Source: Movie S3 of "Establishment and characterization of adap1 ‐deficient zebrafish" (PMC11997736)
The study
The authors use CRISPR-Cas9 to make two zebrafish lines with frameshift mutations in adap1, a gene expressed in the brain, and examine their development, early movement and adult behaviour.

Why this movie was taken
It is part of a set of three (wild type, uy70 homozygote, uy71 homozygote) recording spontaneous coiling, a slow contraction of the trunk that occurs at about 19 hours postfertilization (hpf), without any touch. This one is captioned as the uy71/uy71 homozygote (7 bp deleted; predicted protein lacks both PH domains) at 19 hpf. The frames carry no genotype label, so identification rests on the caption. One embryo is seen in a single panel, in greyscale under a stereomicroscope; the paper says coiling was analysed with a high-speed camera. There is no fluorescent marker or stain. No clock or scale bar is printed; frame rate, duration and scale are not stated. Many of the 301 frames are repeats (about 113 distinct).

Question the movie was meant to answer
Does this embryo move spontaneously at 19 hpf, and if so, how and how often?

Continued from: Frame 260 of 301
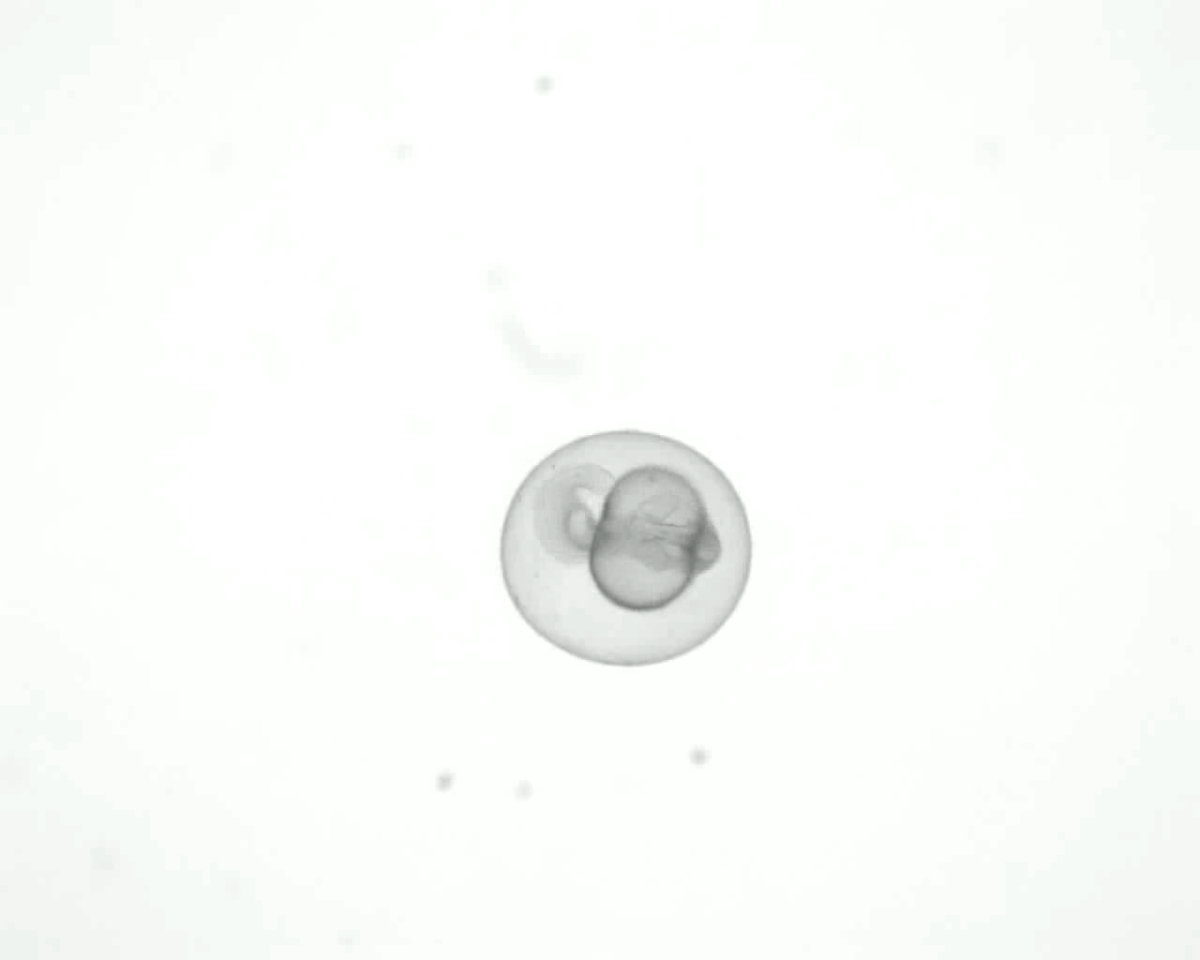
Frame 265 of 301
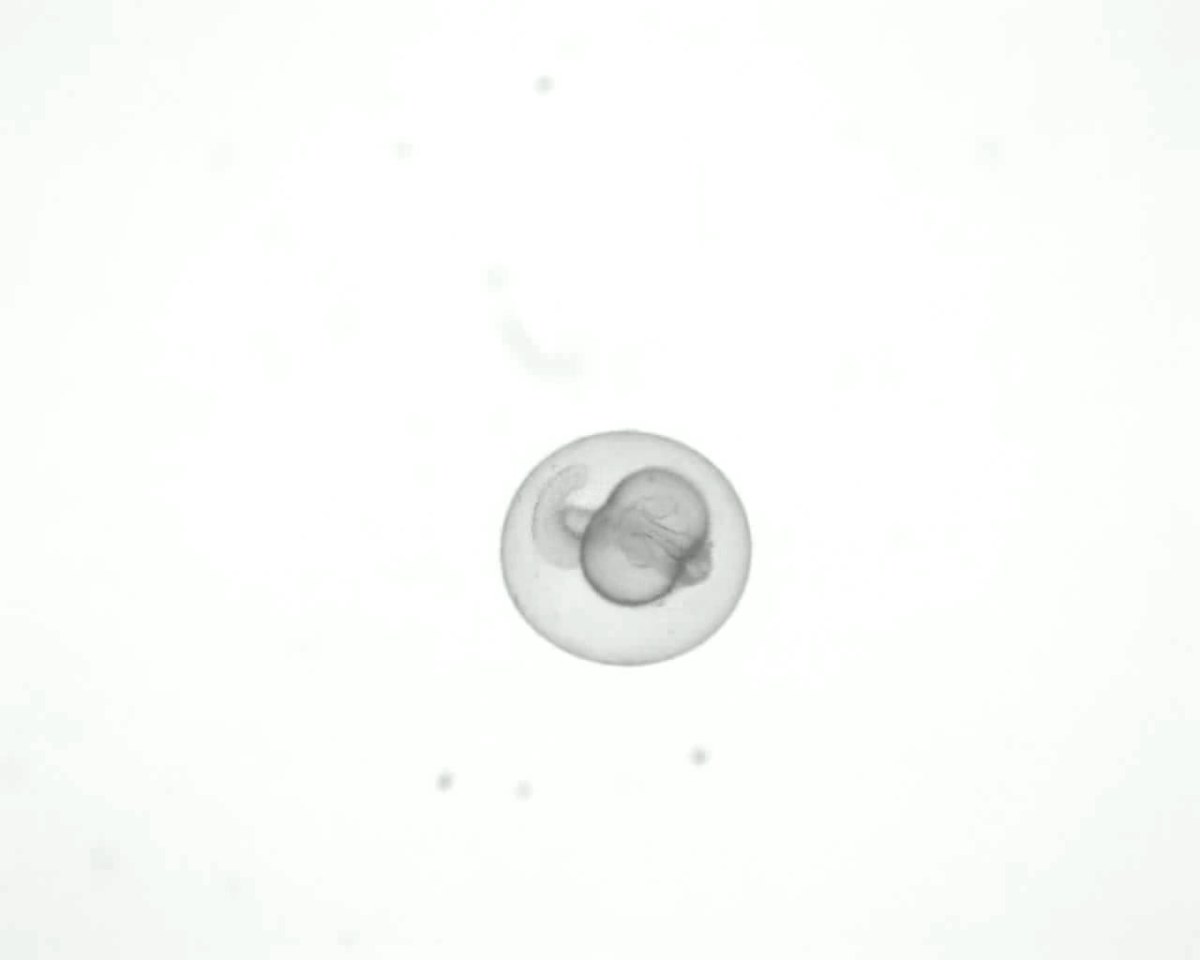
The embryo carries this probable coil into a full hook, most simply because spinal motoneurons on one side are still firing and the axial muscle they drive is still pulling. The tail tip comes clear of the yolk, the gap between them widens, and the trunk shows as a short stalk. Meanwhile the midline and head wedge tilt steadily, and the yolk looks rounder. Together these changes suggest that the whole body is rolling as the floating head and yolk counter-rotate, so part of the tail's apparent opening is a change of view. The motion is continuous, with no pause or reversal.

The posture closely matches frame 14, 251 frames earlier, or four cycles of about 63 frames. The rhythm has therefore held across nearly the whole recording in this captioned mutant, which supports a working spinal pacemaker and muscle without intact Adap1. A held coil springing open remains possible, and the contracting side is still hidden by the roll.

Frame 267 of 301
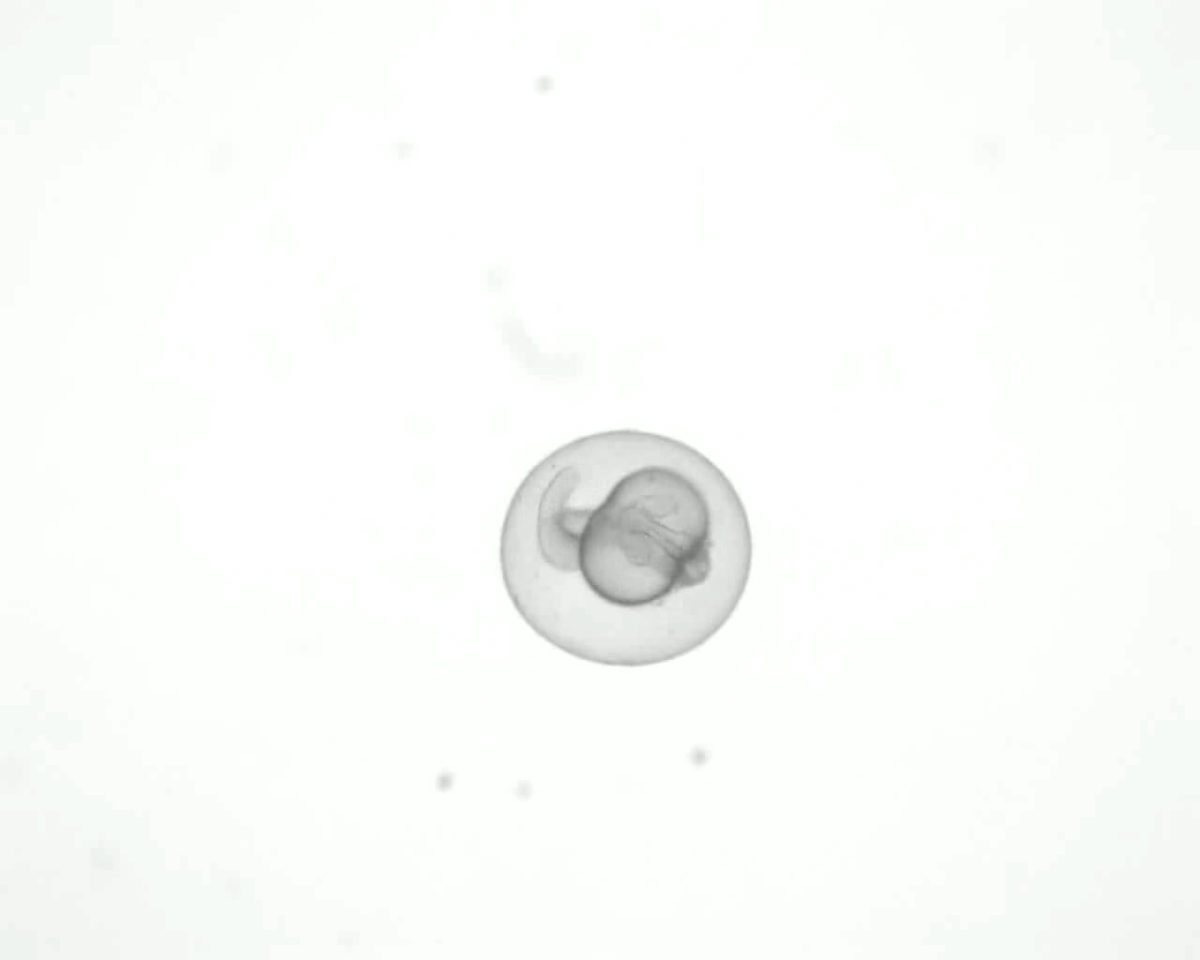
The embryo has reached or just passed the peak of this movement, and the tail is beginning to leave its full hook. This is probably because motoneuron firing is falling and axial muscle is starting to relax. Within two frames the free tail tip loses its inward curl and narrows, and the tail's outer edge draws in and flattens. The yolk, midline and head wedge hardly turn, so the counter-rotation that accompanied the opening has nearly stopped and the change is confined mainly to the tail.

The narrowing probably includes the tail tilting out of the viewing plane, so some of the apparent straightening may be perspective. This fits the start of the quick infolding that followed the hooks in earlier cycles. Two frames cannot separate early relaxation from a continuing contraction that now twists the tail; slow shortening of the tip next, with head and yolk still, would favour relaxation.

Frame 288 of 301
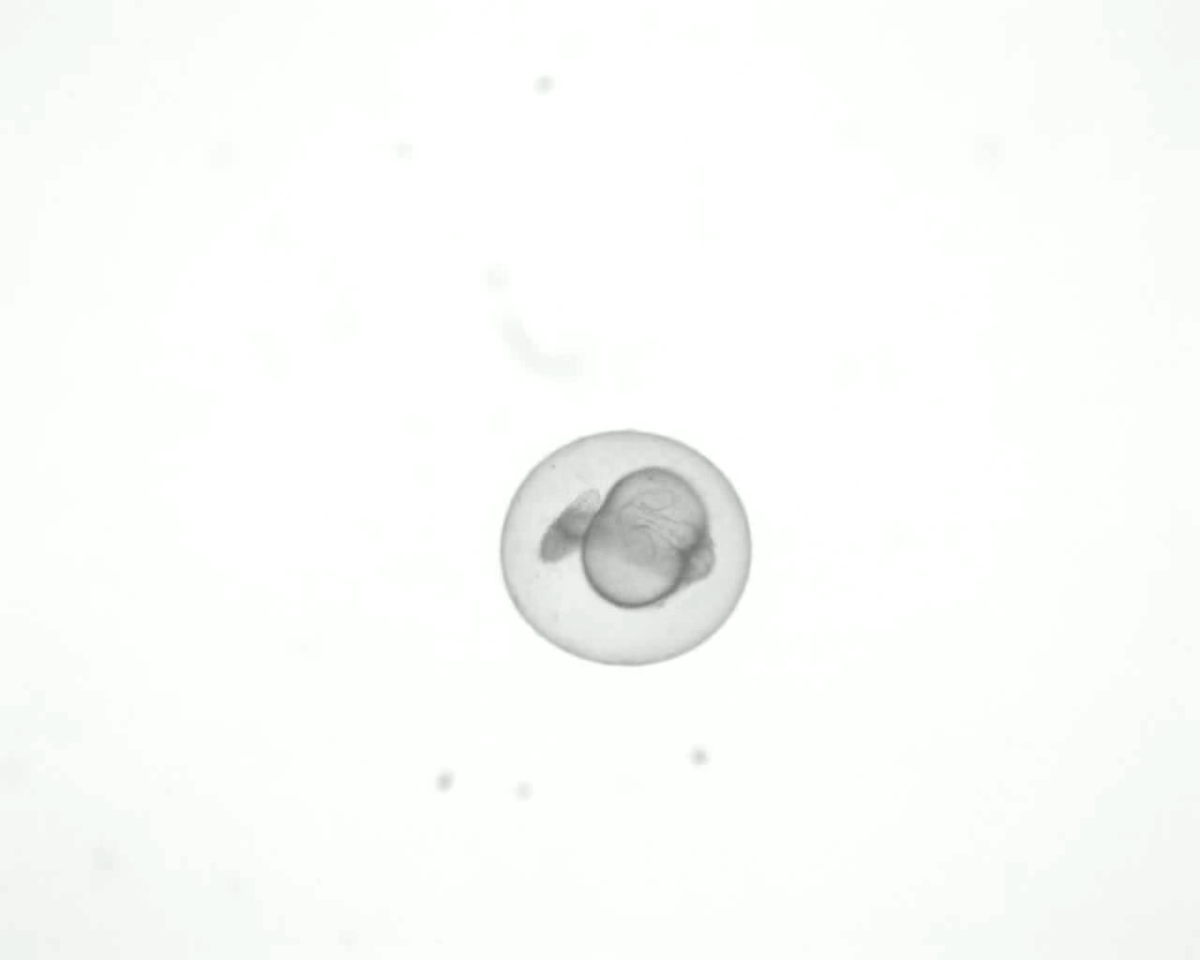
The embryo relaxes from its hook and then starts the next fast phase, so the test I set at frame 267 mostly favours relaxation. The tail narrows, and its pale free tip shortens gradually while the bend near the trunk becomes denser. Head and yolk turn back by only about 4°, as expected if motoneuron firing has stopped and axial muscle is lengthening against fluid. The densening probably means the tail is turning so that light crosses more tissue, and foreshortening may account for much of the shortening.

From about frame 287 the tail turns outward faster while the head and midline shift the opposite way, so the trunk itself is changing its bend. Earlier outward swings began near frames 36, 100, 164 and 227, so this onset, about 60 frames after the last, comes close to when the rhythm predicts and slightly early. That fits a new motoneuron burst, perhaps on the opposite side, but release of stored bend remains possible. The tail is still angled and some pale tip still shows, so the swing is not complete.

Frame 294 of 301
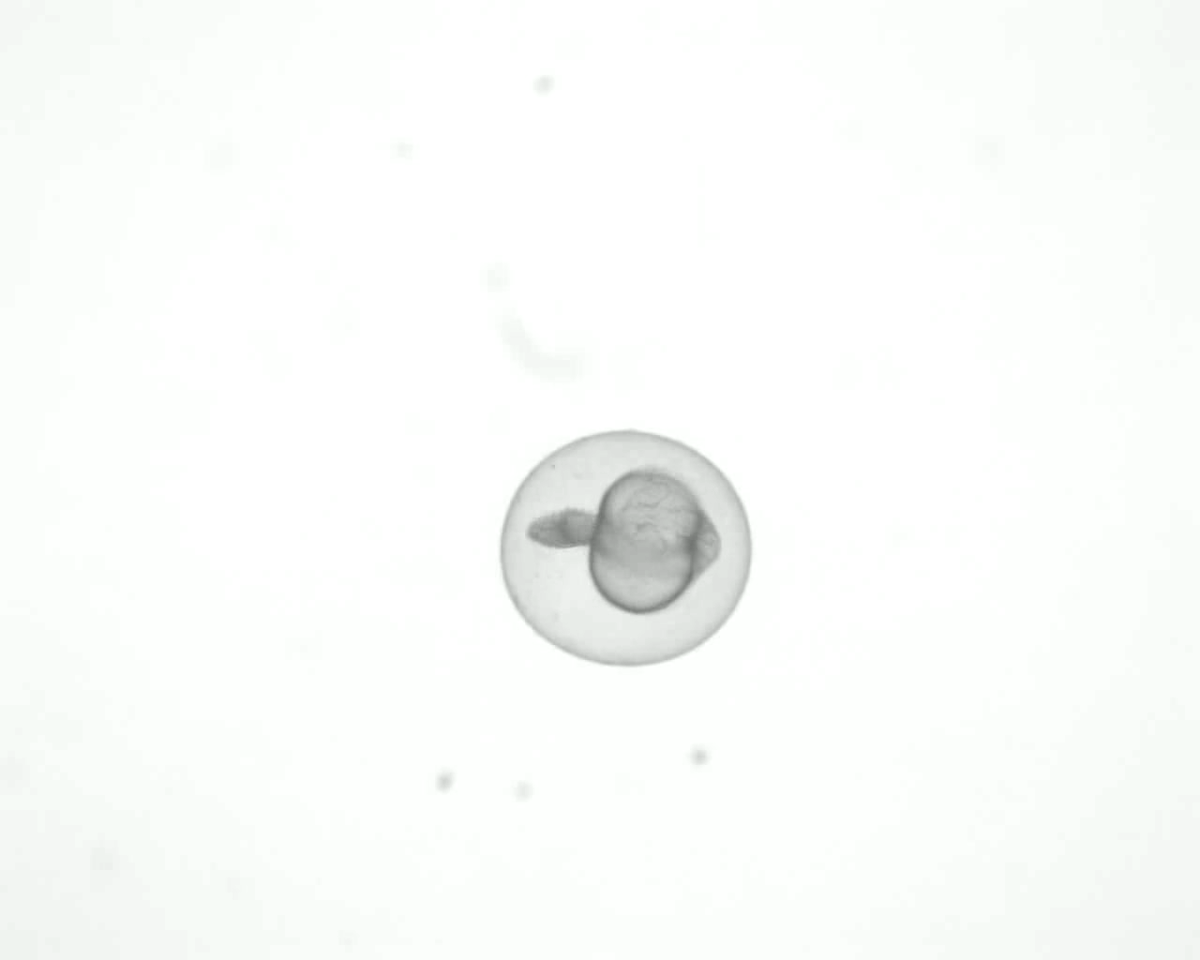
The embryo carries the outward swing that was starting at frame 288 most of the way to straight, probably because a new burst of spinal motoneuron firing is contracting axial muscle on the flank the tail is moving toward. The tail turns without reversing until it lies almost in line with the body, while head and yolk turn about 17° the opposite way, so the bend within the trunk is being undone. The yolk outline narrows and the midline lines tilt, so the body is probably rolling as well.

The pale tip disappears against the trunk early in the swing and does not come out at the far end. The spindle's outer end may therefore be the bend of a folded tail rather than its tip, which makes its angle a poor measure of true straightness.

This swing began about 60 frames after the one before, close to the 63-64 frames between earlier swings, supporting a sustained pacemaker rhythm in this captioned mutant. The tail has not yet passed straight, so release of stored bend remains possible.

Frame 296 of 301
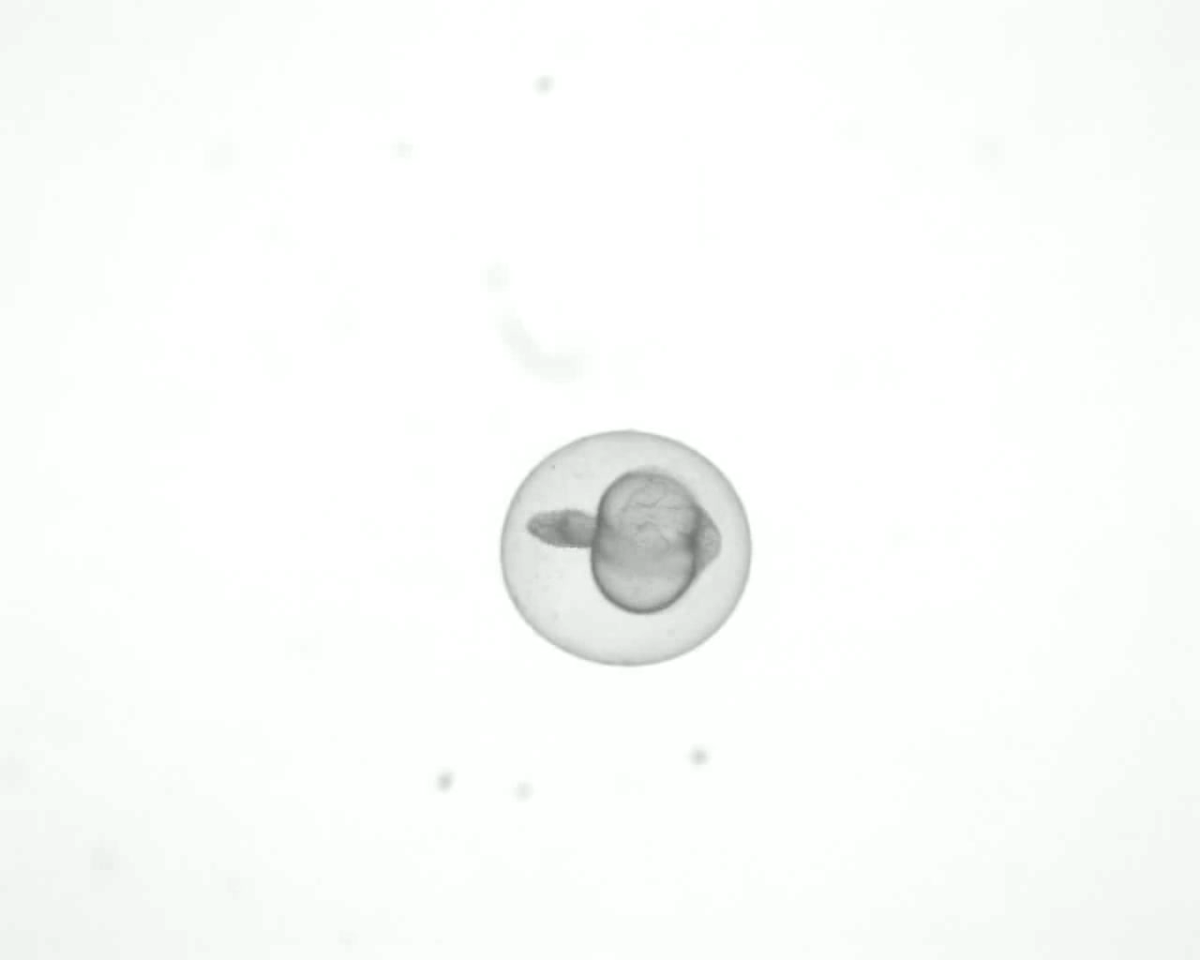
The embryo carries its trunk on in the same direction to the body line, most simply because motoneurons on the flank it is moving toward are still firing or have only just stopped. The tail spindle turns about another 14°, and head and yolk turn about 4° the opposite way, bringing both ends toward the same flank. This is a change of bend in the trunk, since a rigid body turning in its fluid would carry tail and head round together.

The swing is slowing as the tail nears straight, unlike the swing at frames 231-236, which did not slow as the tail crossed the body line. This embryo's outward swings vary in strength, so a weaker burst would explain it, but release of stored bend, slowing near its resting shape, now fits about as well. The spindle may also be a folded tail, and a slight roll could shift its apparent angle. A clear bend past straight would strengthen the case for a new coil.

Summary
In other work, gap-junction-coupled spinal interneurons and motoneurons depolarise together on one side, at about 0.1-1 per second, contract that side's axial muscle and coil the trunk [PMC3525839, PMC4179717]. This embryo, captioned a uy71 homozygote, shows movement that fits such drive. It makes ten fast movements, beginning near frames 5, 36, 61, 100, 127, 164, 190, 227, 256 and 287. They alternate in direction. In one, the tail opens into a hook and head and yolk turn one way; in the next, the tail swings outward to or past the body line and head and yolk turn back. After nearly every one, the bend eases slowly and only partly back, as relaxing muscle would allow. Outward swings vary in strength: the one from frame 227 went furthest past straight, that from frame 164 hardly reached it, and that from frame 287 passes straight modestly as the movie ends. The floating body probably also rolls. Neither neurons nor muscle are labelled, so assigning fast phases to contraction remains inference.

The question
Yes, this embryo moves spontaneously at its stated 19 hpf: the trunk and tail change their bend with no touch visible. "How" is answered partly. The movement is most simply a series of coils on alternating sides, because fast phases start from near stillness, reverse direction each time, and sometimes carry the tail past straight. Rolling hides which side shortens, and release of stored bend could contribute. "How often": ten fast phases in 301 frames, 25-39 frames apart, so a full back-and-forth cycle takes about 63 frames (56-66). If hooks alone are coils, there are five. No frame rate is stated, so there is no rate in seconds; at a guessed 30 frames per second it would be about one coil per second. The paper's wild-type movie shows similar fast phases 23-33 frames apart in its later part, and the uy70 movie shows four, about 55-71 frames apart. Coiling in this embryo therefore looks broadly like wild type if frame rates match. Intact Adap1 appears unnecessary for coiling, if the caption is right; one embryo per genotype cannot show that rate or strength is normal.

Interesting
1. Timing is steadier than strength: cycles last 56-66 frames while the outward swing varies from barely straight to far past it. This could mean a stable pacemaker without intact Adap1 and variable motoneuron recruitment, or simply changing roll. Maternal adap1 product, related genes or a partly working truncated protein could also support coiling; mice lacking the homologue show no brain-development deficit [PMC7808333]. I am confident of the repetition, not its cause. Time-stamped recordings of many genotyped siblings and maternal-zygotic mutants would test this, with gap-junction block to test the pacemaker.

2. The two fast phases are unevenly spaced: the hook follows the swing by about 25-29 frames, but the swing follows the hook by about 31-39. If they are coils on opposite sides, the two sides are not in simple antiphase, perhaps because two loosely linked pacemakers differ in timing. Dechorionated embryos filmed from above, with calcium imaging of motoneurons on both sides, would decide.

3. The head and yolk turn against the tail, and the body probably rolls, inside a stationary chorion. Coiling might therefore stir the surrounding fluid and help oxygen exchange. Turning is clear; the function is a guess. Tracer beads and oxygen sensors in moving and paralysed embryos would test it.

